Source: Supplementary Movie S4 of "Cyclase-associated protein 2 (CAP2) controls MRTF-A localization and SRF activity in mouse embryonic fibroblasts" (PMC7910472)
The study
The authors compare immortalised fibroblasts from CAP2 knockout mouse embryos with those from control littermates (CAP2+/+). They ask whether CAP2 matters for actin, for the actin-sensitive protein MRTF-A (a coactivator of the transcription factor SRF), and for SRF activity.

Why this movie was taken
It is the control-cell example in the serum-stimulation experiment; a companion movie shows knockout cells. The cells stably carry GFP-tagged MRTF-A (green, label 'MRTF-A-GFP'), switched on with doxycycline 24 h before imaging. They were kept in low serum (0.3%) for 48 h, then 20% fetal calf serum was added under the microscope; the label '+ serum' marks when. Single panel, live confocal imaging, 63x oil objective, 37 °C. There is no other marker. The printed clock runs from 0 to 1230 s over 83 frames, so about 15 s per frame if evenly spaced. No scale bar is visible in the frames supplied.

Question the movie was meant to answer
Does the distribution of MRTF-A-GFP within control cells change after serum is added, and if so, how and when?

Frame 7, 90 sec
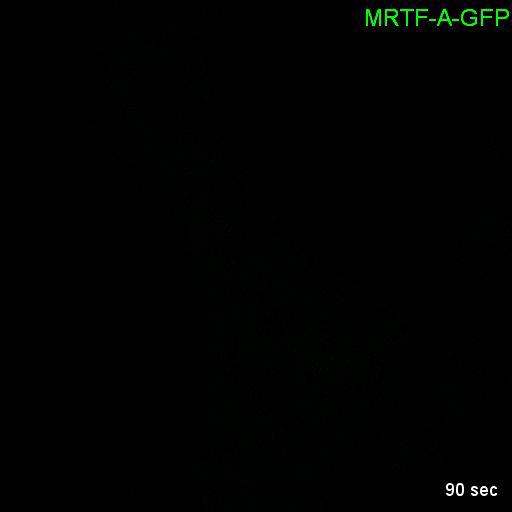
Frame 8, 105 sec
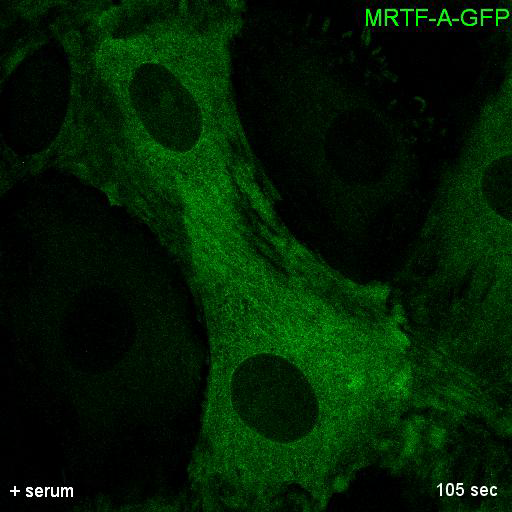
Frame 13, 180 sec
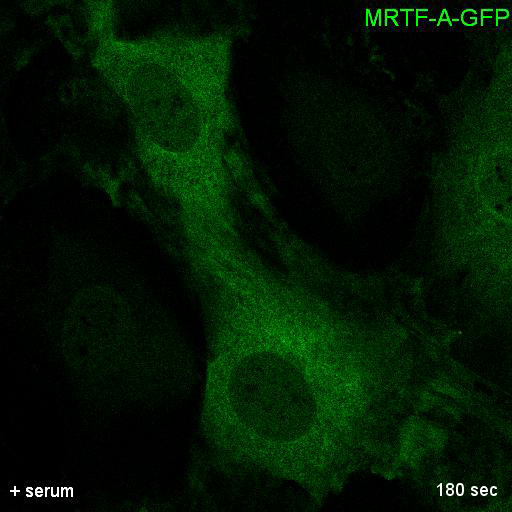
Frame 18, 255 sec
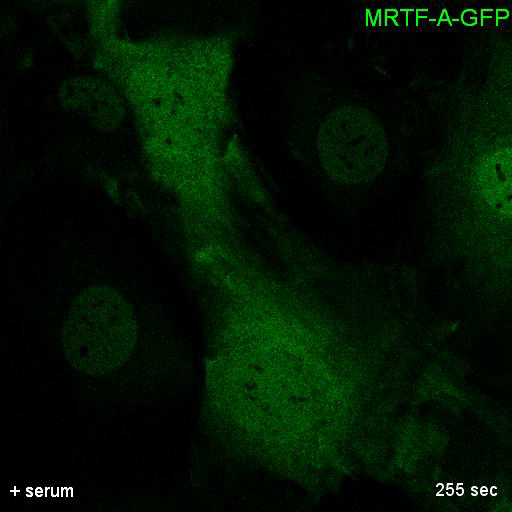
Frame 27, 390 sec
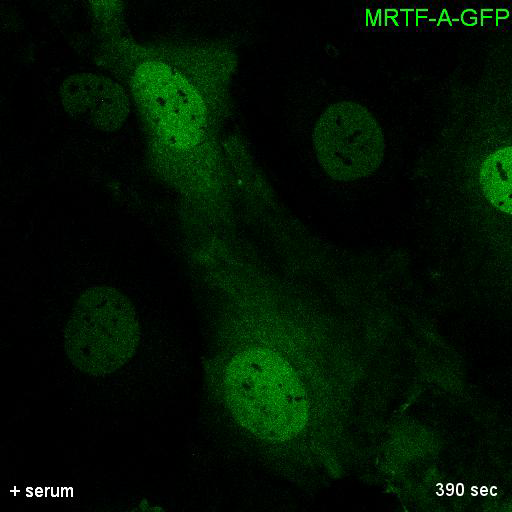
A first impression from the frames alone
The moderate expresser fills its nucleus faster, in absolute terms, than the brightest cells, which a simple import ceiling does not explain. The frames show the edge cell starting with less cytoplasmic MRTF-A-GFP than the two bright cells. It nears parity at about 165-180 s, and by 255-270 s its visible nucleus is brighter than either bright nucleus, which are then only at parity. It is established that MRTF-A import is active and is blocked by G-actin. If the brightest cells were slow only because import was saturated, a cell with less substrate should not gain nuclear signal faster. My inference is that the bright cells have slower or weaker actin signalling, a larger G-actin reserve, more export, or two nuclei sharing one cytoplasm. This weakens the earlier reading that expression level alone sets the order of response. Only part of the edge nucleus is in view.

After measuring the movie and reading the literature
One edge cell's nucleus brightens faster, but briefly
In the first few minutes after serum, one cell at the frame edge (1 of 5 nuclei measured) brightens its nucleus about 1.3 to 1.9 times faster than two somewhat brighter neighbours, but the lead fades by about five minutes, is not seen in the one other movie, and does not show what controls the protein's entry.

The tests that would show cause cannot be run on this movie (no nuclear volumes, no actin or Rho readout, no second control movie), and the one repeat test, the knockout movie, came out against the inversion (0 of 1).

In serum-starved fibroblasts MRTF-A-GFP sits in the cytoplasm and enters the nucleus within minutes of serum. The first reader saw that one cell cut by the right edge (E) filled its nucleus faster than the two brightest nuclei (A, B), though it began with less signal.

The pixels agree, for 1 of 5 nuclei measured. E starts at 38 units of perinuclear cytoplasm against 45 and 55, and gains 0.42 units/s against 0.29 for both over frames 8-18. It reaches nuclear-cytoplasmic parity at 183 s, against 216 and 235. Four E sub-regions agree. The lead is brief: 1.8-1.9-fold in frames 8-13, about 1.3 in 13-19, about 1.0-1.2 in 20-30. Part is an onset about 20 s earlier, and small-patch ranges overlap.

What is seen is a gain in concentration, not import flux. Scaled by nuclear area, E (1416-1682, from an extrapolated outline) matches B (1564) and exceeds only A (1056). E's cytoplasm does not empty distinctly faster than B's. Unequal onset or geometry could suffice. Against my reading, correcting for the unequal brightness step at serum addition enlarges E's lead.

Identical saturated import in every nucleus is indeed a poor fit, as the first reader argued. But his further step, that expression no longer sets response order, is not supported: parity follows starting signal in 5 of 5 nuclei, and early gain per starting signal falls in the same order. This too is fragile. The order was noticed afterwards, A and B may be one cell, dim backgrounds are clipped, and it breaks down after frame 20.

The source paper gives mean latencies and crops E out of Fig. 3A; Fig. 4 and Fig. S4 do not address it. The nearest paper opened, PMC6438519, shows MRTF-A localisation depending on expression relative to G-actin, with overexpression favouring the nucleus at steady state. Import requires importin beta and Ddx19 (PMC4309436). I found no published plot of single-cell serum import rate against expression, in a limited search.

Verdict: a real, small and transient difference in one partly visible nucleus, most likely ordinary variation. Its cause is untested.

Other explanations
1. Expression still sets relative response through limiting import or activation (about 25%, may co-exist). FOR: parity order is exactly the order of starting signal in 5 of 5 nuclei, and gain per starting signal falls in exact order in all four windows up to frame 20 (rho -1.0). AGAINST: chance of such an order is 1/120 for 5 independent cells but 1/24 if A and B are one cell, and it was chosen after looking; in later windows the order breaks (rho -0.3, then +0.7); dim cells' background is clipped (lowL 61-89% zeros). 
2. Focus or brightness artefact (about 20% as main cause). FOR: dark frame 7, then unequal steps (cytoplasm A 1.49, B 1.41, E 1.13; nuclei 2.19, 1.95, 1.77), continuing focus change. AGAINST: smooth rise, resolved nucleoli, and step correction enlarges E's lead.
3. Two nuclei sharing one cytoplasm: cannot tell. Continuous cytoplasm before serum, lamella-like edge between A and B late (a check picture).
4. More G-actin reserve, weaker Rho signal or more export in A/B: not testable. Two-rate fits gave negative export constants for A, B, C and were discarded.
5. Uneven illumination: would scale E's nucleus and cytoplasm together, so cannot give E's earlier parity.

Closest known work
Nearest opened: PMC6438519, MRTF-A-GFP in C2C12 myoblasts. Same: localisation depends on expression relative to the G-actin pool; individual cells followed live under strain. Different: more plasmid gives MORE nuclear MRTF-A at steady state; images every 5-10 min; no serum import rate per cell in the passages read.
PMC4309436 (opened): MKL1 import needs importin beta and Ddx19 in NIH 3T3, so import factors could limit; no single-cell rate against expression in the passages read.
PMC6440972 (opened): single-cell SMAD4/2 translocation at doxycycline-set levels; large heterogeneity; dynamics called consistent across overexpression levels. Different pathway.
PMC4963197: not opened (abstract only); Rho/ERK phosphorylation and G-actin control MRTF-A localisation.
Competition-limited import in vivo was recalled from memory but not found, so it is not used.
What is left as new: only a per-nucleus serum time course in 5 control nuclei, with 1 out of expression order in absolute rate.

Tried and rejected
Duplicate frames: none by adjacent-frame difference. Saturation: none in A, B, E cores. Automatic segmentation failed near parity, merging A and B with cytoplasm; tracked cores and rings used instead. Two-rate import/export fit rejected (negative export, residuals 4-5 units). Cytoplasmic depletion varies widely by box within a cell (B 2.05-8.04, E 2.59-4.53, A 0.06-2.05 per 1000 s), so it cannot bear much weight. S5 parity times rejected because of focus loss. Nucleus F rejected because it changes place across the serum step. Step correction, tried as a possible explanation of E's lead, made the lead larger.

